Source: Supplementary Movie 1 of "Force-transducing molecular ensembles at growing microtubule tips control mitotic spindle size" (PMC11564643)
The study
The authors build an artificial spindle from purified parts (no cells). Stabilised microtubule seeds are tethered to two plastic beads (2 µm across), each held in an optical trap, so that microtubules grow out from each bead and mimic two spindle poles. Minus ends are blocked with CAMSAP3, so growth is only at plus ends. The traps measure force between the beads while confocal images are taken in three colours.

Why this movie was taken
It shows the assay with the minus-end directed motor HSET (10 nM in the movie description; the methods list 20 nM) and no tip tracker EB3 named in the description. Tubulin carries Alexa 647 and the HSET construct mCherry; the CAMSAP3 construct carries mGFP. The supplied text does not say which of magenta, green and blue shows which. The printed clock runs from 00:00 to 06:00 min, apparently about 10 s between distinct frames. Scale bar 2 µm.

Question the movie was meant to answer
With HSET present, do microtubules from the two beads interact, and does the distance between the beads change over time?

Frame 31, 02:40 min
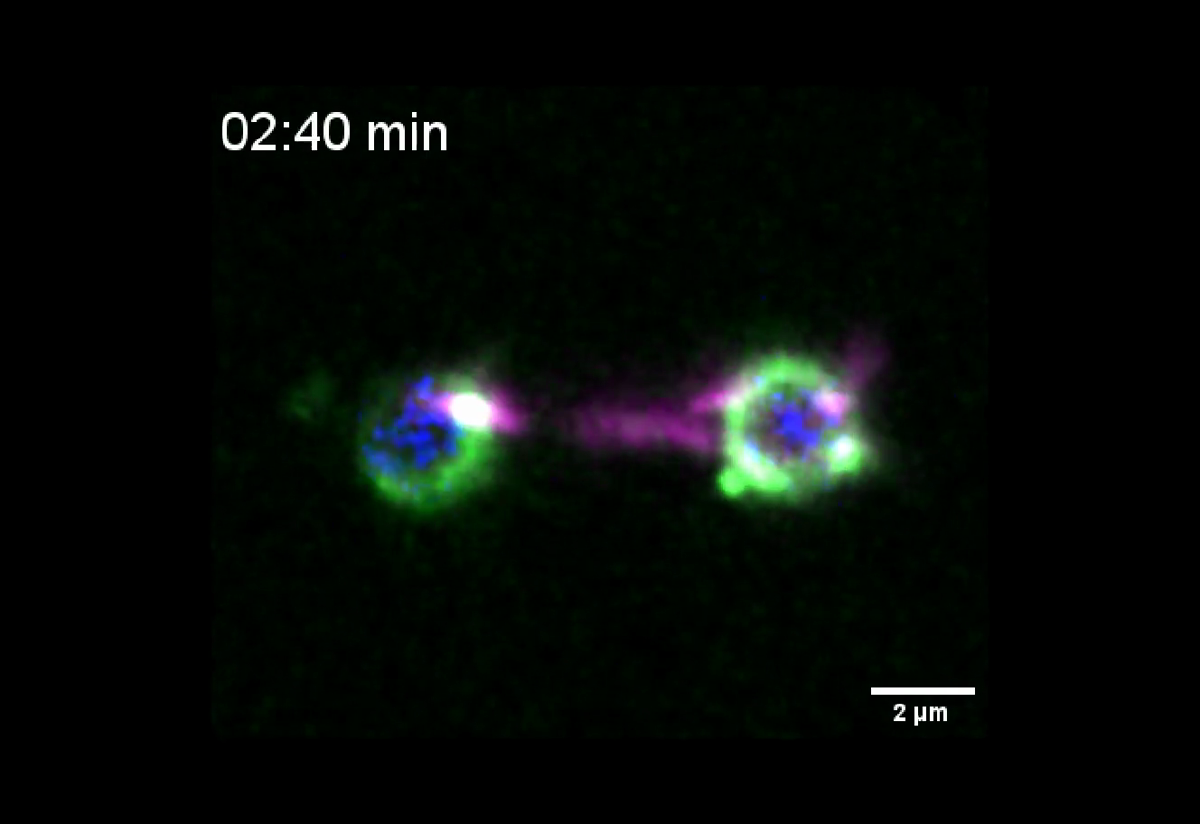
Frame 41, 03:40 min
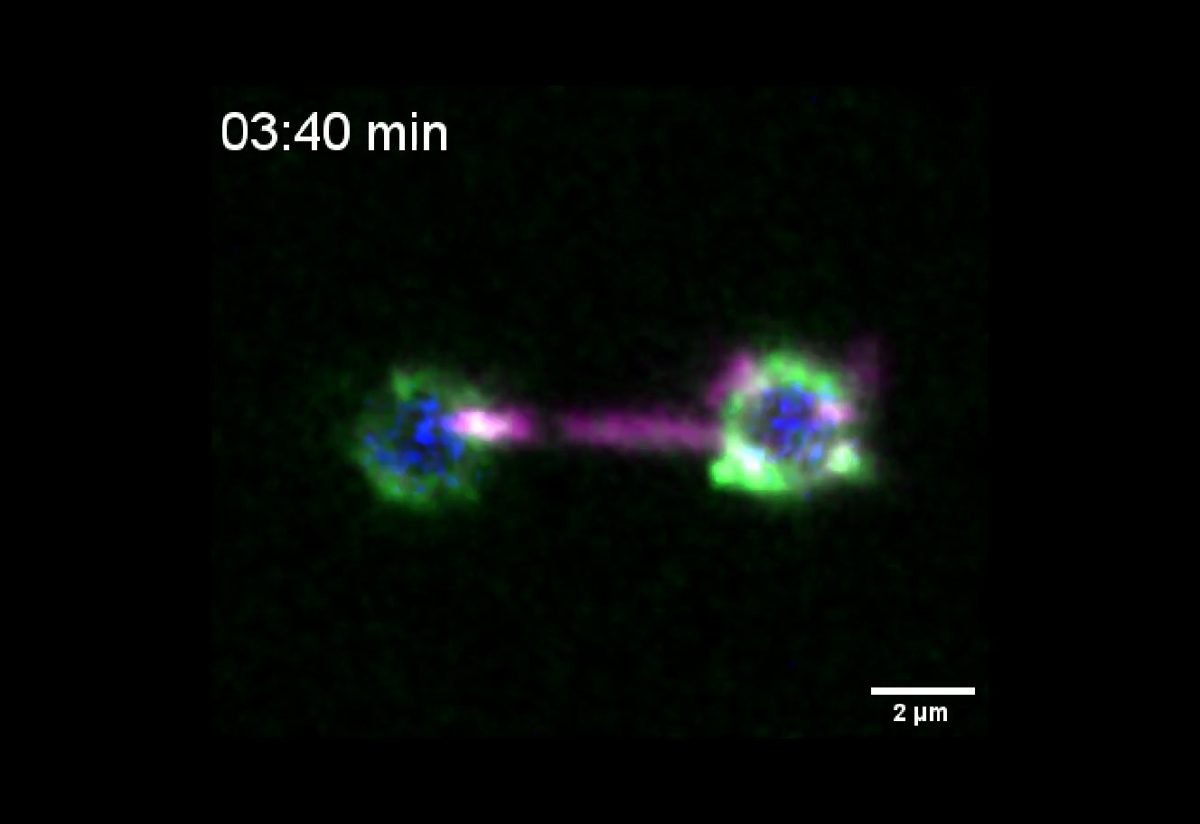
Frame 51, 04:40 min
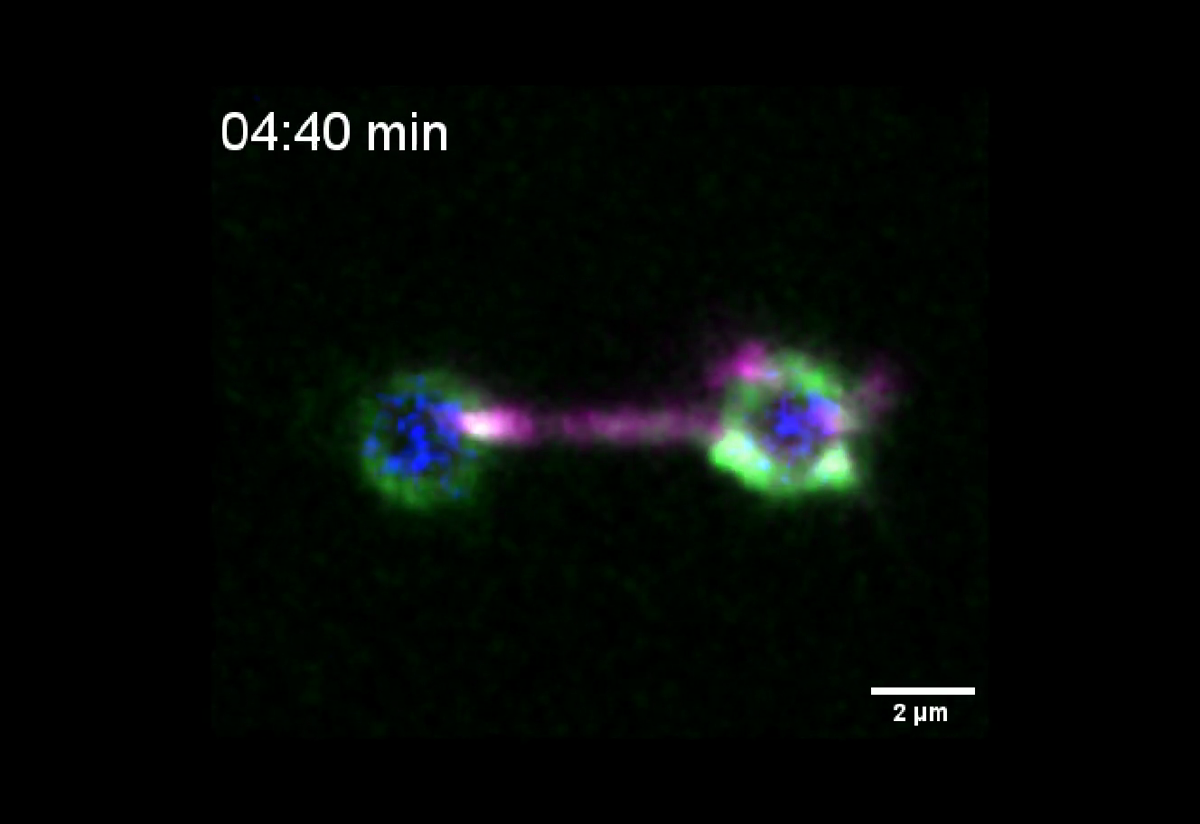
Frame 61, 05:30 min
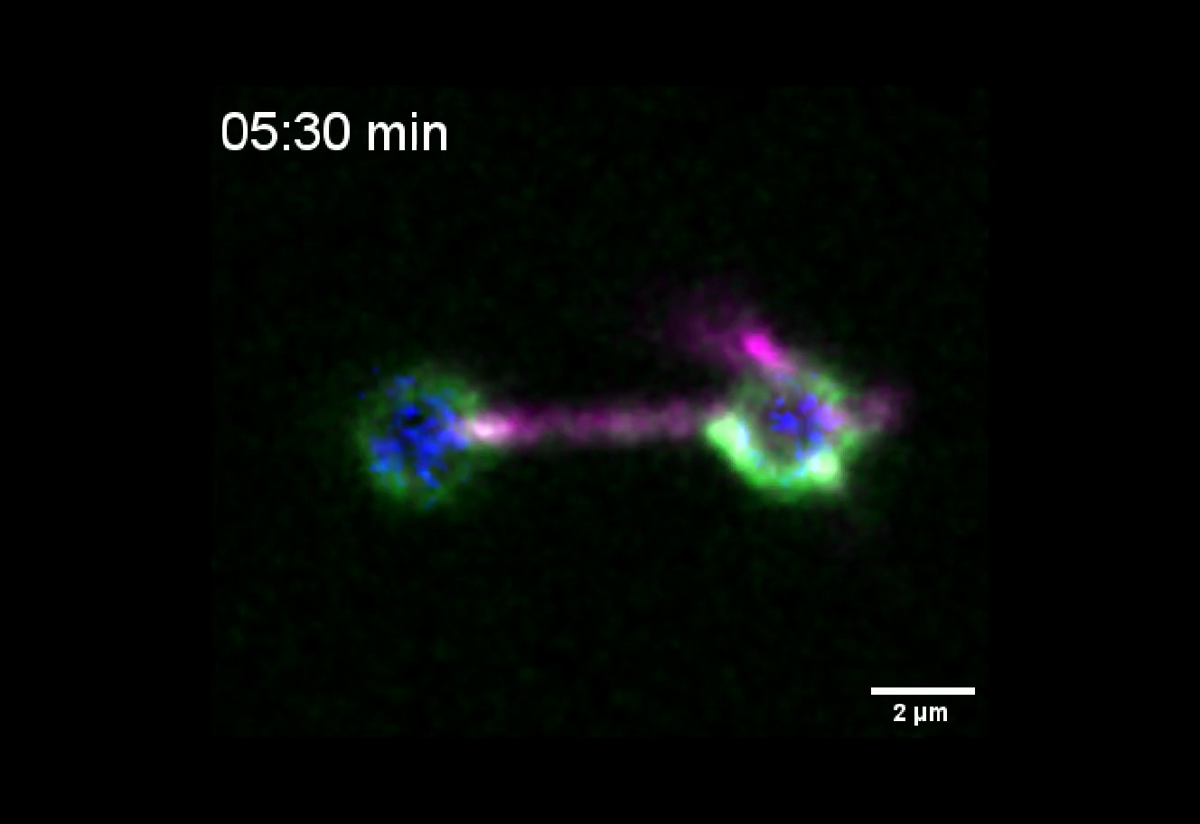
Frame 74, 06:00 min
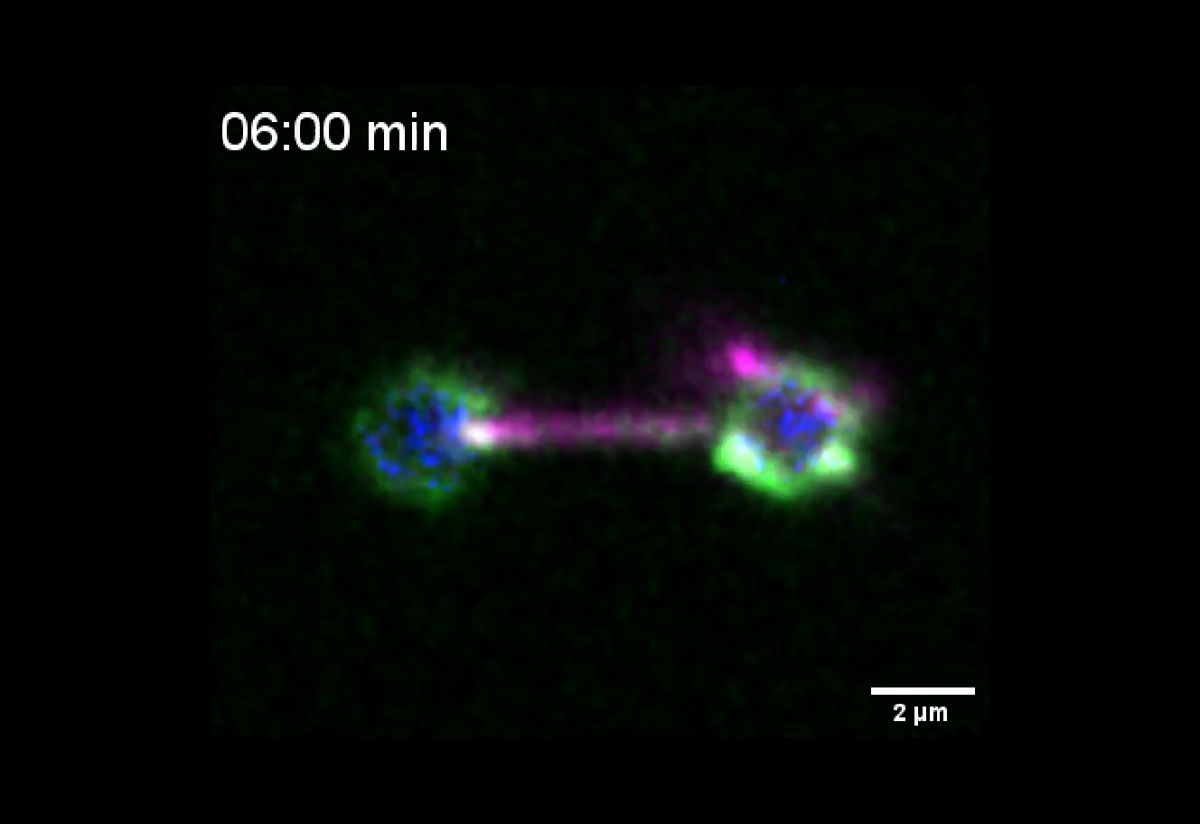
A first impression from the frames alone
The coat signal, probably HSET, marks the linking bundle but is sparse on the neighbouring unlinked rod. From 02:50 the axial bundle carries mixed tubulin and coat signal along its length. The shoulder rod and fan, from the same bead and clear at 05:30–05:50, are nearly pure tubulin signal even though the rod is bright. Both groups sit in the same solution, so uniform binding to available lattice does not readily explain the difference. In other reconstitutions kinesin-14 motors enrich in microtubule overlaps. My inference is that the bundle has a different architecture, such as antiparallel overlap or tighter packing, which would be indirect evidence for real contact between the arrays. A greyish patch already lies near the lower side of the first bead's fan at 00:40–01:00, so this population may predate the stable link.

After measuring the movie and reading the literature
Linking microtubule bundle carries more probable motor signal
In one movie of an artificial spindle, the microtubule bundle joining two beads ends up with more probable motor signal per tubulin than the unconnected fibres on the same bead, by about four times for one bright rod and more modestly for the others, but whether connection causes this was not tested.

The central test, whether the bundle contains antiparallel overlap, cannot be run here: there are no polarity marks, raw channels, focus series or colour key. What follows concerns one bead pair in one movie.

Microtubules grow from two trapped beads in HSET. From 02:50 a straight bundle joins them, while a bright rod with a faint fan stands on the right bead's shoulder. The first reader saw motor-like green on the bundle but little on the rod.

That contrast is real. Green per tubulin is lower on the rod in 10 of 10 images from 4:20 to 6:00, 0.11-0.20 against 0.42-0.54. It survives equal tubulin brightness and omission of halo correction. Earlier the rod is too small to measure well and sometimes nearly equals the bundle. The fan carries about half the bundle's ratio, so 'nearly pure tubulin' is too strong.

Do other unconnected fibres behave like the rod? Only in part. At 4:40-6:00 far-side fibres are poorer than the bundle in 8 of 8 images by local flanks and 8 of 9 by halo subtraction. At 2:50-4:20 they are poorer in only 6 of 10, and before that the link-side strand was no richer than they were. The bundle therefore gained green over time while its tubulin declined slightly.

This pattern fits HSET accumulating in a stable crosslinked bundle, possibly with antiparallel overlap. The paper reports such enrichment with separate channels in a surface assay, so the idea is expected. But several results count against a simple rule. The left stub, part of the link, is only 0.26-0.30. The rod's sector was already low in most early images, though not at 0:00. Between 2:20 and 4:00 much tubulin left that sector without loss of green, although starting from 0:00-1:50 green did fall. The denser HSET movie is mixed: one bead favours the link at frame 10, the other does not, and later the link is saturated. Work on Ncd found no overlap enrichment.

My commitment is modest: about 0.5 for enrichment through crosslinking or overlap, and about 0.35 that the rod was mainly a separate motor-poor population. The rod's identity through time is inferred from its moving with the rotating bead. Green as HSET is inferred too. Supplementary Fig. 1 shows only distance traces for this assay. What remains new is a per-fibre comparison on one bead, of limited interest.

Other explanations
1. The rod is a separate, intrinsically motor-poor population (about 0.35 as the main cause of the rod contrast). For: its sector read 0.17-0.27 in 5 of 6 measured early images; from 2:20 to 4:00 sector tubulin fell R4108 to 2315 while green did not fall, G720 to 1037. Against: 0:00 read 0.34 and three of the six exceed the rod's later maximum of 0.20; compared with 0:00-1:50 instead, green did fall somewhat; bundle gain over the same time confounds the sum; identity of early strand and later rod is inferred from matching rotation.
2. Focus or chromatic offset on a tilted rod (about 0.1): cannot be excluded without z data; equal tubulin brightness and persistence argue against.
3. Display scaling, halo or bleed-through (about 0.05): survives matched brightness and no halo subtraction.
4. Green is CAMSAP3 (about 0.12): poor fit, as CAMSAP3 is described as a minus-end cap.
GMPCPP seed chemistry is not favoured: seeds look HSET-positive in the surface assay. Rivals are not mutually exclusive.

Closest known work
Nearest: PMC11564643 (source; opened) - HSET enrichment in antiparallel overlaps in a surface assay. Same motor and effect; differs in having known polarity and EB3, and no beads. Left as new: only the per-fibre comparison on one trapped bead, including a motor-poor rod. PMC5992172 (opened, passages): Ncd 'did not enrich' in overlaps in an Ase1 assay, so enrichment is not universal for kinesin-14. PMC6037785 (opened, passages): HSET-tubulin clusters, bundles and asters; no bead link. PMC7244531 (listing only): Ncd torque on antiparallel microtubules, a lead only. The overlap-length paper of Braun 2017 was not found in the open collection.

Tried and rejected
My first reading, that far-side fibres equal the bundle and so connection is irrelevant, was rejected: it holds at 2:50-4:20 but fails at 4:40-6:00 (8 of 8). The wide-sector fan sum gave ratios above 1 before the fan appeared, from a lopsided halo. Flank ratios before 2:50 are noisy (one 0.72, one -0.27). A Movie 4 strip measurement was contaminated by text and is not quoted. A check returned nothing and was rerun. Literature searches found no closer bead-aster result.

